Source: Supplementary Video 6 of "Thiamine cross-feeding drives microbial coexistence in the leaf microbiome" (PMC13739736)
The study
The authors survey microbes living in and on leaves of wild Arabidopsis thaliana across Europe, then use laboratory inoculations, genetics and sequencing to test how two of them, the yeast Dioszegia hungarica and the oomycete leaf parasite Albugo laibachii, affect each other.

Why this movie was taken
To look directly at the two organisms together, off the plant. Yeast of strain EY (not genetically modified) from a fresh agar plate was streaked on a glass slide, and hatched A. laibachii zoospores (the swimming spore stage) in water were dropped on top, under a coverslip raised with tape to give them room to swim. Light microscopy, x40 or x64 magnification, no fluorescent marker; nothing in the frames is labelled. Videos 5 and 6 together contain eight separate cases at various yeast densities, so the view may cut from one field to another; how many are in this file is not stated. Frames were taken 0.167 s apart, played 10 times faster than real time (stated for Videos 1 and 2, said to be taken under the same conditions). Black scale bar 5 µm.

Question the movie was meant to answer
How do zoospores move when yeast cells are nearby?

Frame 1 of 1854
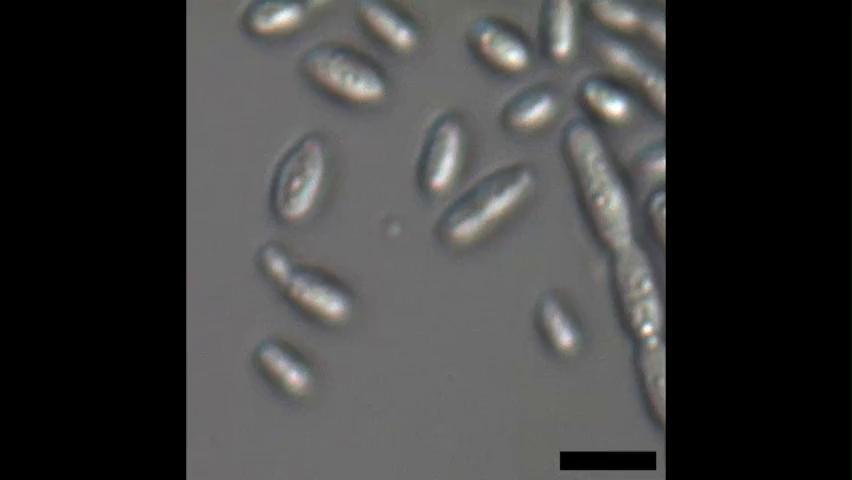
This preparation brings together two leaf colonisers without the leaf. *Dioszegia hungarica* is a basidiomycete yeast, walled and non-motile, that multiplies by budding and can reach its surroundings only by contact or by what it secretes. *Albugo laibachii* is an oomycete and obligate parasite of Arabidopsis. In oomycetes generally, zoospores are wall-less cells driven by two unlike flagella, the hair-bearing front one pulling. They live on stored reserves, steer by chemical and physical cues, then drop their flagella and build a cyst wall before germinating; *Albugo* typically does this near stomata. With host cues absent, the movie asks whether nearby yeast attracts, repels, slows or traps zoospores.

Most yeast cells are smooth ovals about 3–5 µm long, with open water between them and denser packing toward one corner. One carries a smaller cell at its pole, most likely a bud. Longer, granular cells joined end to end at constrictions look like a pseudohypha-like chain; some *Dioszegia* species form poorly developed pseudohyphae (PMC10858432).

In the water between them lies one faint body well under 1 µm across. It is probably what the study calls a zoospore, because in the companion movies of one zoospore with one or three yeast cells the free-moving non-yeast body is a similar sphere. That identity is uncertain: *Phytophthora* zoospores are about 9 by 5 µm (PMC9068220), and no flagella show here.

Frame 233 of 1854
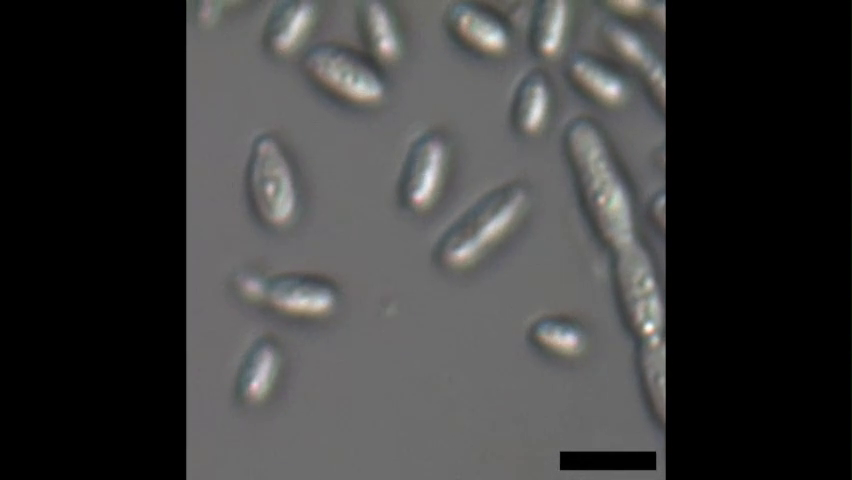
The small zoospore candidate makes its first contact with yeast in this interval, and the contact is brief. Over roughly 39 s it wanders up to about 4 µm from its start, comes within about half a micrometre of the budded cell, then reaches the end of the long tapered cell. It stays against that end for about 2 s, slips round its tip and drifts back into open water. The yeast neither holds it nor visibly changes it.

Its movement does not look like swimming. It covers a few tenths of a micrometre per 0.67 s with no straight run, whereas *Phytophthora infestans* zoospores run at about 114 µm/s (PMC11554144). Thermal jostling of a body this small would look the same, so it is either a non-swimming zoospore or fragment, a bacterium or debris.

The yeast is moved by the water too. Most free cells turn and shift by only about 1 µm, each in its own direction, while the short cell beside the chain tip tips flat and then upright. The budded cell swings round with its small partner attached, which strengthens the bud reading. The chain and one granular oval near the denser group barely move, so they may be stuck to the glass or, for the chain, too large to be jostled. No larger swimmer appears.

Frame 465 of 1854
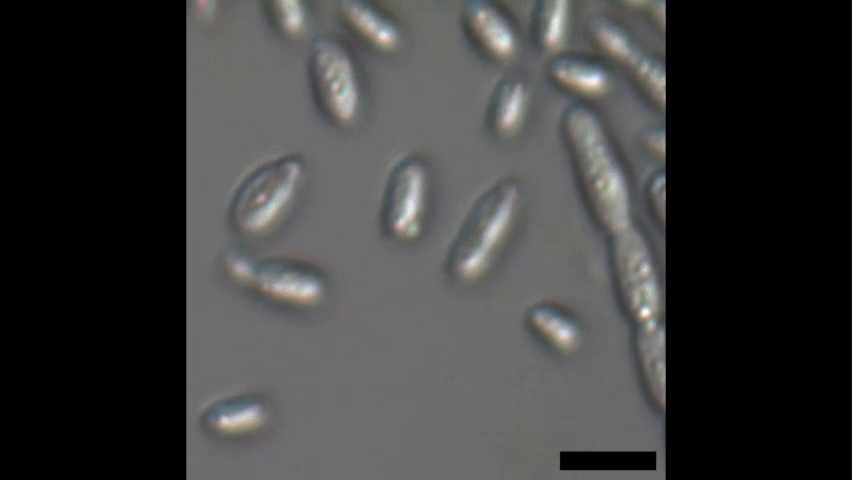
The small zoospore candidate drifts through open water for most of this interval, then reaches a central yeast cell and ends overlapping its pole. Over another 39 s or so it takes an irregular path, passes beneath that oval's end, wanders into the gap beside the long tapered cell and comes back to the oval in the last few seconds. The reversals argue against a steered approach; a body this small would make such a path by thermal motion, so the contact could be chance, and whether it sticks cannot yet be judged.

The yeast is still moving passively. The lone short cell at the sparse edge swings, stands on end so that its oval looks round, then lies flat again about 2.5 µm from where it began, as thermal tumbling of a free walled cell would do, probably with weak flow; its neighbours turn less and in unrelated directions.

My earlier suggestion of attachment was too strong: the granular oval near the denser group now swings toward upright, and even the chain shifts by under 1 µm, although stage drift could explain the latter. The budded cell's partner stays attached without clear growth, as expected over so short a time.

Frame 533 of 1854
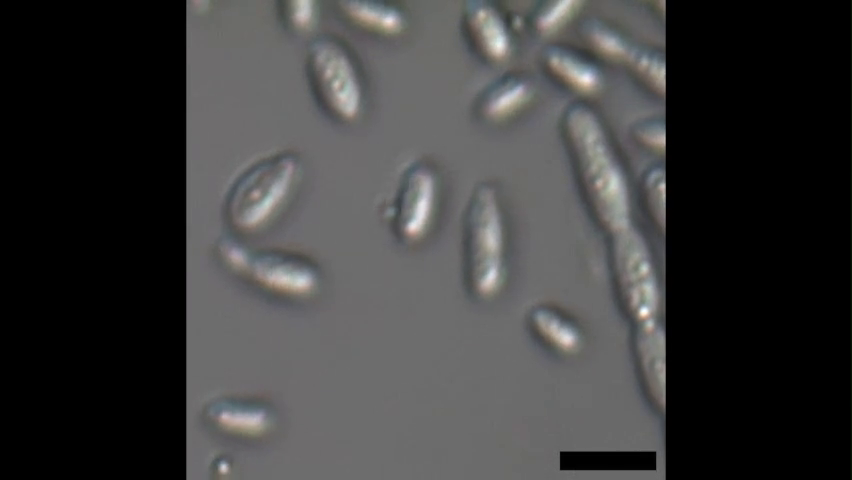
The small zoospore candidate stays against the central yeast cell for the whole interval, about 11 s. It sits at the pole, passes over or beneath that end and comes out on the other flank, just clear of the wall, so it is not firmly fixed. Its earlier motion in open water would have carried it only about 2 µm in this time, so chance lingering is possible, as is a weak hold on the yeast surface. Neither partner changes visibly: the yeast is not engulfed or burst, and the body does not grow or germinate.

The yeast continues to turn passively. The long tapered cell swings by roughly 30° toward upright, while the short oval by the chain tip turns the opposite way, most of it early on. Opposite turns by near neighbours argue against one shared current, and this much rotation is about what thermal motion should give a cell around 5 µm long. The chain holds its place.

Other specks, about 1 µm or less, appear near the dense group and at the sparse edge. They are of the same size as the candidate, so nothing here separates zoospores from bacteria or debris by size alone.

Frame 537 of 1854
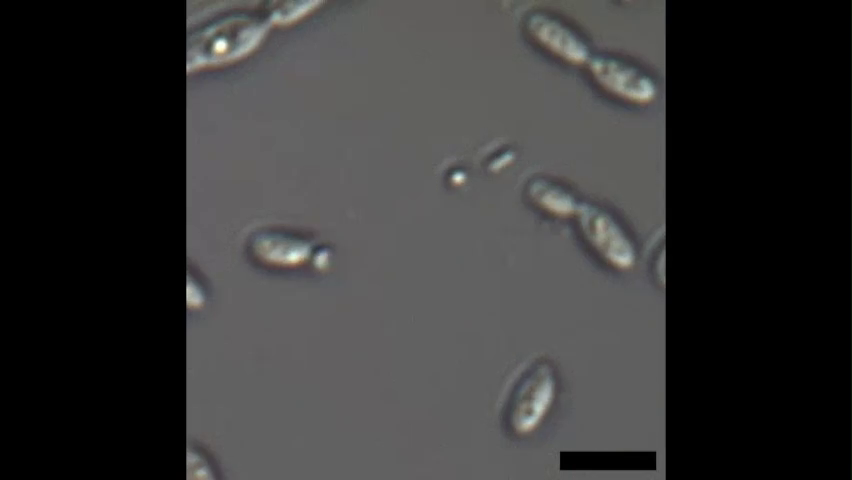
The movie has cut to a different field, so the new cells did not arrive in under a second; the first case ended with the small zoospore candidate still against a yeast cell.

The yeast here is sparser and seems to have been dividing when it was taken from the agar. One cell has a body of about 1 µm at its pole, probably a young bud, though a zoospore candidate or an adhering particle could look the same. A pair joined at a narrow neck has one clearly smaller partner, as expected of a well-grown bud, and another pair is nearly equal, so close to separating. These are different cells at different stages, not growth seen over time. The elongated cells in one corner hold a strongly refractile body, probably a lipid droplet.

A rod about 1.5 µm long lies beside a smaller sphere, about 2.5 µm from centre to centre, in open water. The sphere resembles the body the study treats as a zoospore in its companion movies, while the rod looks bacterial. Having both together makes bacteria a serious alternative for the spheres as well, since a short rod seen end-on would look round.

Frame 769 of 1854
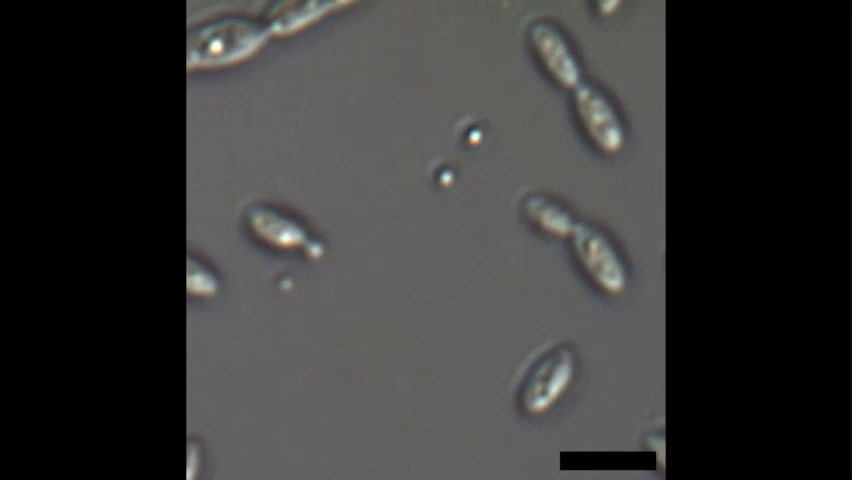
A small body keeps touching a budding yeast in this second field without being captured. It begins against the pole beside the young bud, moves over the mother's end and onto its flank, drifts off by a micrometre or more, then returns to the bud several times before moving clear near the end of these 39 s. It could be one of the study's zoospores or a bacterium. Repeated return could reflect a weak hold, but a slowly diffusing body beside a yeast often meets it again by chance.

Two more bodies, the sphere and the likely bacterial rod, wander in open water. They come nearly together and separate again. The sphere advances only about 0.4 µm per 0.67 s with no sustained run, so it shows no directed swimming toward yeast. The rod tumbles, looking round when end-on, and seems pinched at times, so it may be two cells dividing.

The yeast is still moved by the water. The nearly equal pair rotates roughly 25°, much of it in the last 6 s or so, without its neck bending or parting, and the lone oval swings toward horizontal and partly back. The small body at the budding cell's pole keeps its place as the mother turns, so it now looks more surely like a young bud.

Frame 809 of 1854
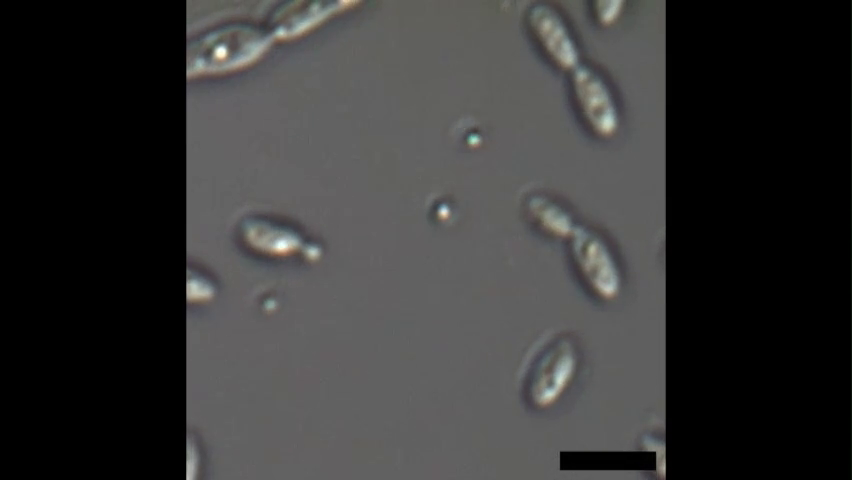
The small bodies in the water, any of which could be the study's zoospores or bacteria, still move without going anywhere in particular, and the yeast turns more slowly, as larger cells should. In about 7 s the rod goes from end-on to lying flat, turns in the plane and stands end-on again, yet finishes within a fraction of a micrometre of its start. That much turning without net progress fits thermal motion, not flagellar swimming. At its fullest length the rod looks fairly even, which weakens my earlier idea that it was two dividing cells. The sphere ends about 1.5 µm farther from it, so the two are not attached.

The budding cell swings about 10–20° one way and then back past its starting angle, with its small bud fixed at the pole. The body that had kept touching this yeast moves farther off, which argues against a lasting hold: contact here ends in free separation, with no visible damage to either partner. The nearly equal pair turns only slightly and its neck holds. No body makes a directed approach to yeast in this interval.

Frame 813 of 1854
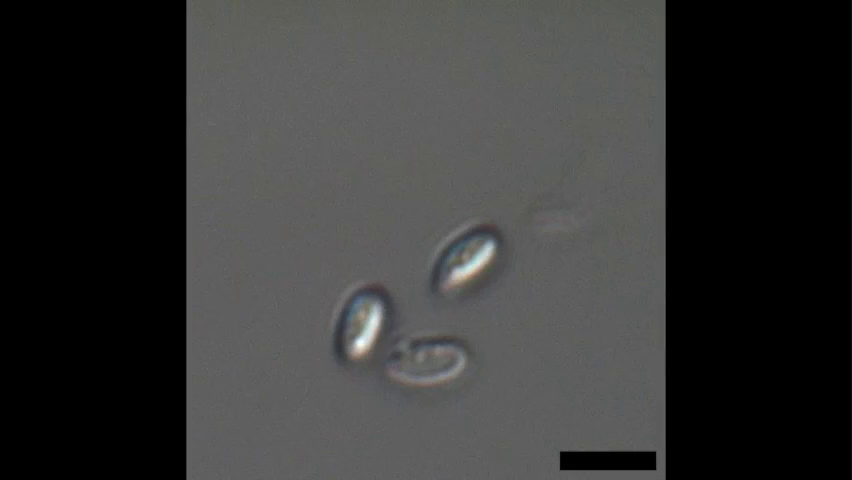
The movie has cut to a third field, so these cells are not survivors of the earlier group. Yeast is now very sparse, leaving any swimmer plenty of open water.

Two smooth ovals about 4 µm long bend light strongly, as expected of intact walled yeast with dense cytoplasm, and neither carries a visible bud. The third cell is of similar length but much less refractile: a thin rim encloses sparse granules. It is probably a dead yeast that has lost cytoplasm, although a different focal height could also lower its contrast.

The small dark spot and notch at the end of the pale cell, facing its neighbour, may be a separate body under 1 µm lying over that end. If so, it is the zoospore candidate of this field, since the study's companion movies show similar bodies as zoospores; a break in the wall would look alike until the spot either moves or stays.

A faint elongated shape nearby is probably a cell outside the focal plane; blur from a moving cell cannot be excluded. How these bodies move next should help distinguish the options.

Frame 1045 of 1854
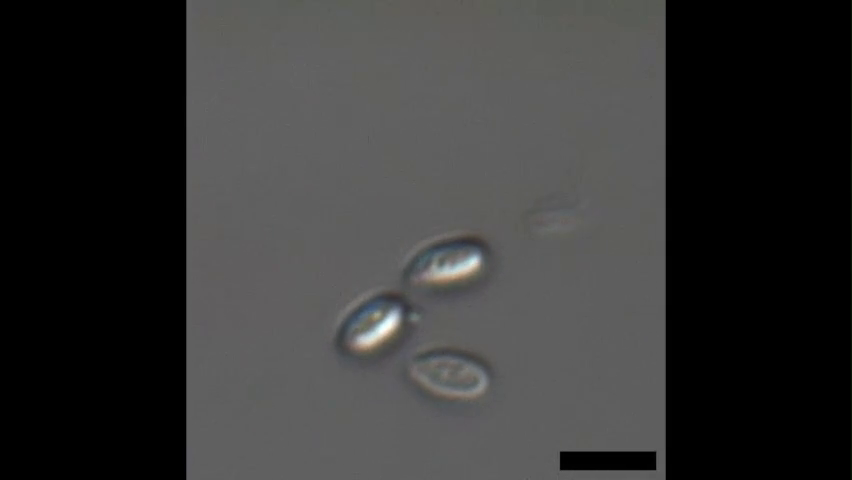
The small zoospore candidate travels from yeast to yeast in this third group. It leaves the pale cell's end within the first second or so, which shows that the notch there was an overlying body and not a wall break. It then follows the nearest refractile oval for much of the next 20 s, showing on one flank, on the other and at its pole. From there it crosses to the second oval, lingers beside it and ends back against the first. Nothing holds it for good, and it makes no long straight run. A weak hold on yeast surfaces would produce this close following, and so would thermal motion of a small body confined near the glass among three cells.

The yeast is drifting and turning passively. Over about 39 s two cells first swing one way; then all three end up rotated the opposite way by roughly 35–50°, at different times. Thermal turning explains the staggered reversals, though the shared final direction leaves room for weak flow. The two refractile ovals come nearly pole to pole, too briefly to call adhesion.

The pale cell keeps its sharp rim, so focus is an unlikely cause. Its granules change arrangement, perhaps jiggling loosely inside a dead yeast, although rolling could look similar. The faint elongated shape keeps its place, which argues against a swimmer.

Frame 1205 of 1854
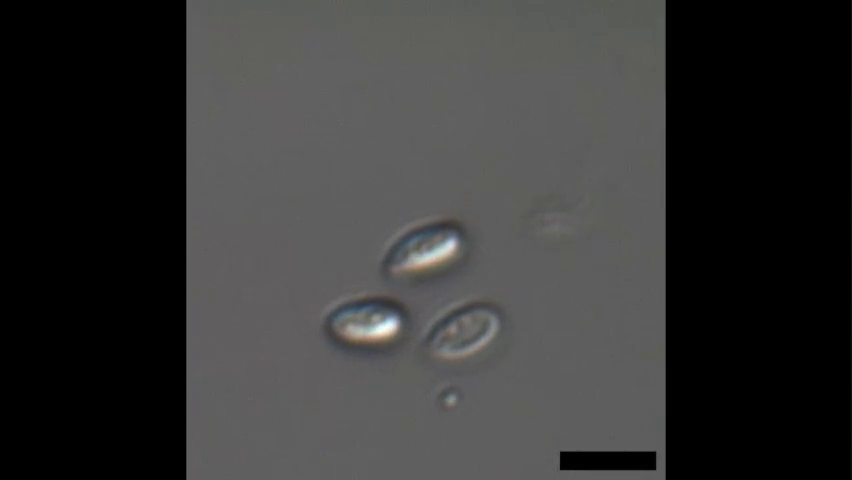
The small zoospore candidate passes round one refractile yeast, touches the pale cell and then leaves the group. It stays at the oval's pole for about 9 s as that cell turns, slips beneath it, comes out below and crosses to the pale cell, whose flank it follows for several seconds before ending free in the water. Any hold on the yeast surface was therefore weak, and chance lingering would look the same. It touches intact and probably dead yeast alike, so the contacts seen do not require a response to living cells.

The yeast is still turning thermally. Over about 27 s, the oval nearest the pale cell rotates clockwise by roughly 55° and then partly back, while the pale cell turns about as far counterclockwise before it too relaxes. Opposite turns by cells a few micrometres apart argue against one current rotating the group, so the weak flow I allowed for earlier now looks less likely. The two refractile ovals, nearly touching at first, separate cleanly, which supports passing contact rather than adhesion.

The pale cell keeps its thin rim and sparse granules throughout, as expected of a dead yeast.

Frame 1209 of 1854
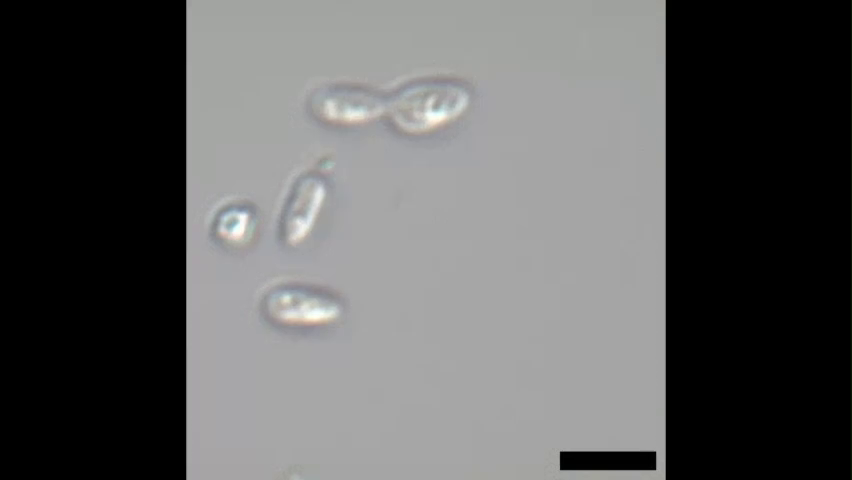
The movie has cut to a fourth field; the third case ended with the small zoospore candidate free in the water, and these cells are not the earlier three rearranged. The yeast is again sparse, and some of it was probably dividing when it left the agar. Two cells of about 4 µm are joined pole to pole at a narrow neck. The slightly larger, more granular partner is probably the mother and the smoother one a nearly full-grown bud, though two cells merely touching would look similar until they turn.

The small round cell is most likely an oval yeast standing on end: it is about as wide as its neighbours, and the first field's cells took this pose as they tumbled. An encysted zoospore is a less likely alternative.

A body under 1 µm sits at the pole of the tilted cell. It could be the zoospore candidate of this case, already in contact, but a very young bud or an adhering bacterium would look the same; whether it turns with that cell should help decide.

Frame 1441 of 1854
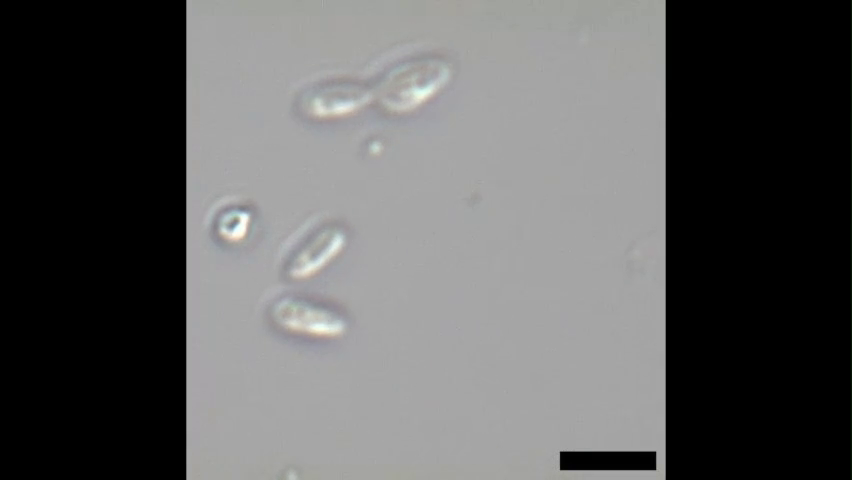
The small body at the tilted yeast's pole is loose, so it is a zoospore candidate and not a young bud. For about 22 s it keeps within roughly a micrometre of that pole, shifting from one side to the other and back and briefly lifting off. It then comes away and reaches the water beside the joined pair, a few micrometres off. Its own motion would carry a free body of this kind about 3 µm in 22 s, so the long stay is compatible with a weak hold but does not prove one. It makes no fast, straight run such as a swimming zoospore should; a tumbling bacterium or debris is possible.

The pair turns by about 10° as one unit with its neck intact, which strengthens the mother–bud reading. The tilted cell drifts about 2 µm toward the lower oval and swings roughly 30° in the last several seconds, fitting thermal motion of a free walled cell.

The round cell hardly moves and never tips over in 39 s. A free oval on end should probably have swung down, so it may be stuck to the glass by its pole, or be truly round. Its stillness also argues against stage drift. A faint outline at the sparse edge is too defocused to identify.

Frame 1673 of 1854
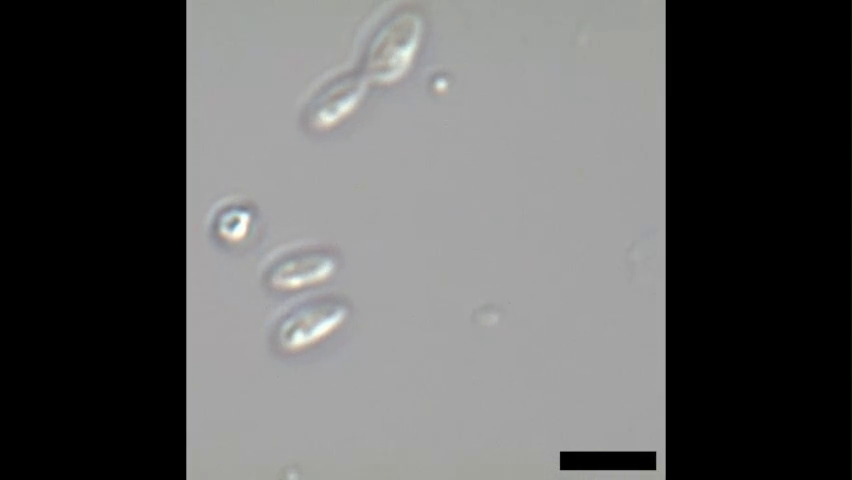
The small zoospore candidate now contacts the budding pair and leaves it again. It approaches the mother, stays against or over her flank for roughly 20 s, then is clear in the water beside her, so nothing firm holds it. Its path again shows no straight run. Oomycete zoospores measured elsewhere swim at around 100 µm/s (PMC11554144), which would cross this 26 µm field within two exposures, so this body is not swimming in that way.

The mother–bud junction holds rigidly while thermal motion turns the pair. Over about 39 s the two cells rotate roughly 30° together, mostly in the last 13 s, and the slight bend between them is preserved, which two cells merely touching would be unlikely to do.

The tilted yeast swings about 60° one way and then partly back, while the lower oval reverses in the other direction. They end nearly side by side, but their independent turning argues against adhesion.

The round cell keeps both its place and its internal pattern, so it is probably stuck to the glass; a free sphere should have rolled. A fainter body about 1 µm wide meanders some 6 µm through open water; it too could be a zoospore candidate, a bacterium or debris.

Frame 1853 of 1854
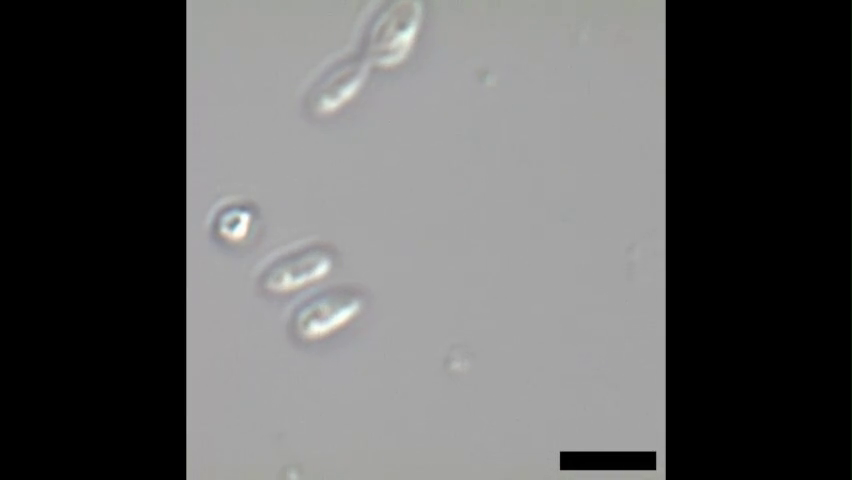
The small zoospore candidate ends the movie in open water, clear of the budding pair it had touched. It goes from bright to dark and faint as it wanders about 1–3 µm from the mother, so it is probably moving in depth through the focal plane; its earlier brightness changes need not mean a tumbling bacterium.

The yeast ends the movie as it began, turned by thermal motion. Over about 30 s, the two neighbouring ovals swing apart in angle until their poles almost meet, then return to nearly parallel, with the lower one sliding about 1 µm along its partner. They stay close, but this sliding and independent turning again argue against firm adhesion. The mother–bud pair shifts by just under 1 µm with its neck intact, while the round cell still shows no movement, as a cell stuck to the glass would.

Across the four fields, small bodies reach yeast, linger for seconds to tens of seconds and usually leave, with no visible harm to either partner. Where they could be followed, they wander as thermal motion would move them. If these are the zoospores of the study, they are not swimming at ordinary zoospore speed; if they are bacteria or debris, no zoospore was seen. A larger swimmer never appears in the sampled frames.

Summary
*Dioszegia* yeast cells are walled and non-motile, so water and thermal motion move them. The body the study presents as an *Albugo* zoospore is probably the one of 1 µm or less seen in each field: in its companion movies of a single zoospore, the free-moving non-yeast body is a similar sphere. Times assume one exposure per frame. In field 1 (0–89 s), this body touched a long yeast for about 2 s, drifted off, then stayed against a central yeast for the last 12 s or so. In field 2 (about 89–135 s), one body repeatedly touched a budding yeast and left, while a sphere and a probable bacterial rod wandered. In field 3 (about 135–201 s), a body passed from a pale cell to two refractile ovals, back to the pale cell and away. In field 4 (about 201–309 s), a body stayed near one yeast's pole for about 22 s, then spent about 20 s at the mother of a joined pair and left. Yeast pairs turned as rigid units, and no bud growth was evident.

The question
The movie answers it only in part. Small bodies meet yeast in all four fields, linger for seconds to tens of seconds and mostly leave. Tracked in fields 1, 2 and 4, they move about 0.4 µm per 0.67 s, with the area explored growing in proportion to time (diffusion about 0.1 µm²/s). The body in the single-yeast companion movie behaves likewise (about 0.2 µm²/s). That is what thermal motion of such small bodies near glass allows; no steered approach, repulsion or lasting capture is shown. *Phytophthora* zoospores are about 9 by 5 µm (PMC9068220) and can run at about 114 µm/s (PMC11554144), so these bodies may be non-swimming zoospores, fragments, bacteria or debris. I found no larger swimmer in open water, but checked only every fourth frame. Confirming an effect would need labelled zoospores, yeast-free and killed-yeast controls, and inert beads of the same size.

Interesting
1. Small bodies linger at yeast surfaces, often at a pole or bud, then leave (frames 129–141, 461–533, 541–769, 813–1189, 1209–1341 and 1521–1637). A weak hold by the yeast surface could slow zoospores on a leaf, but chance contact is equally possible. Confidence in the contacts is high, in a hold low. Contact times compared with those of inert beads and of yeast with altered surfaces would test this.

2. The pale cell in field 3 keeps a thin rim and sparse granules as it turns (frames 813–1205). It is probably a dead yeast, and the small body touches it as well as the intact cells, so contact need not depend on living yeast. Confidence is moderate to low. A viability dye with a chitin stain would help.

3. Elongated, granular cells form a chain in field 1 (frames 1–533). It may be a pseudohypha-like form, as reported in weak form for some *Dioszegia* species (PMC10858432), though a contaminating fungus is possible. Confidence is moderate. Sequencing picked chains and growing single cells under different nutrients would test this.

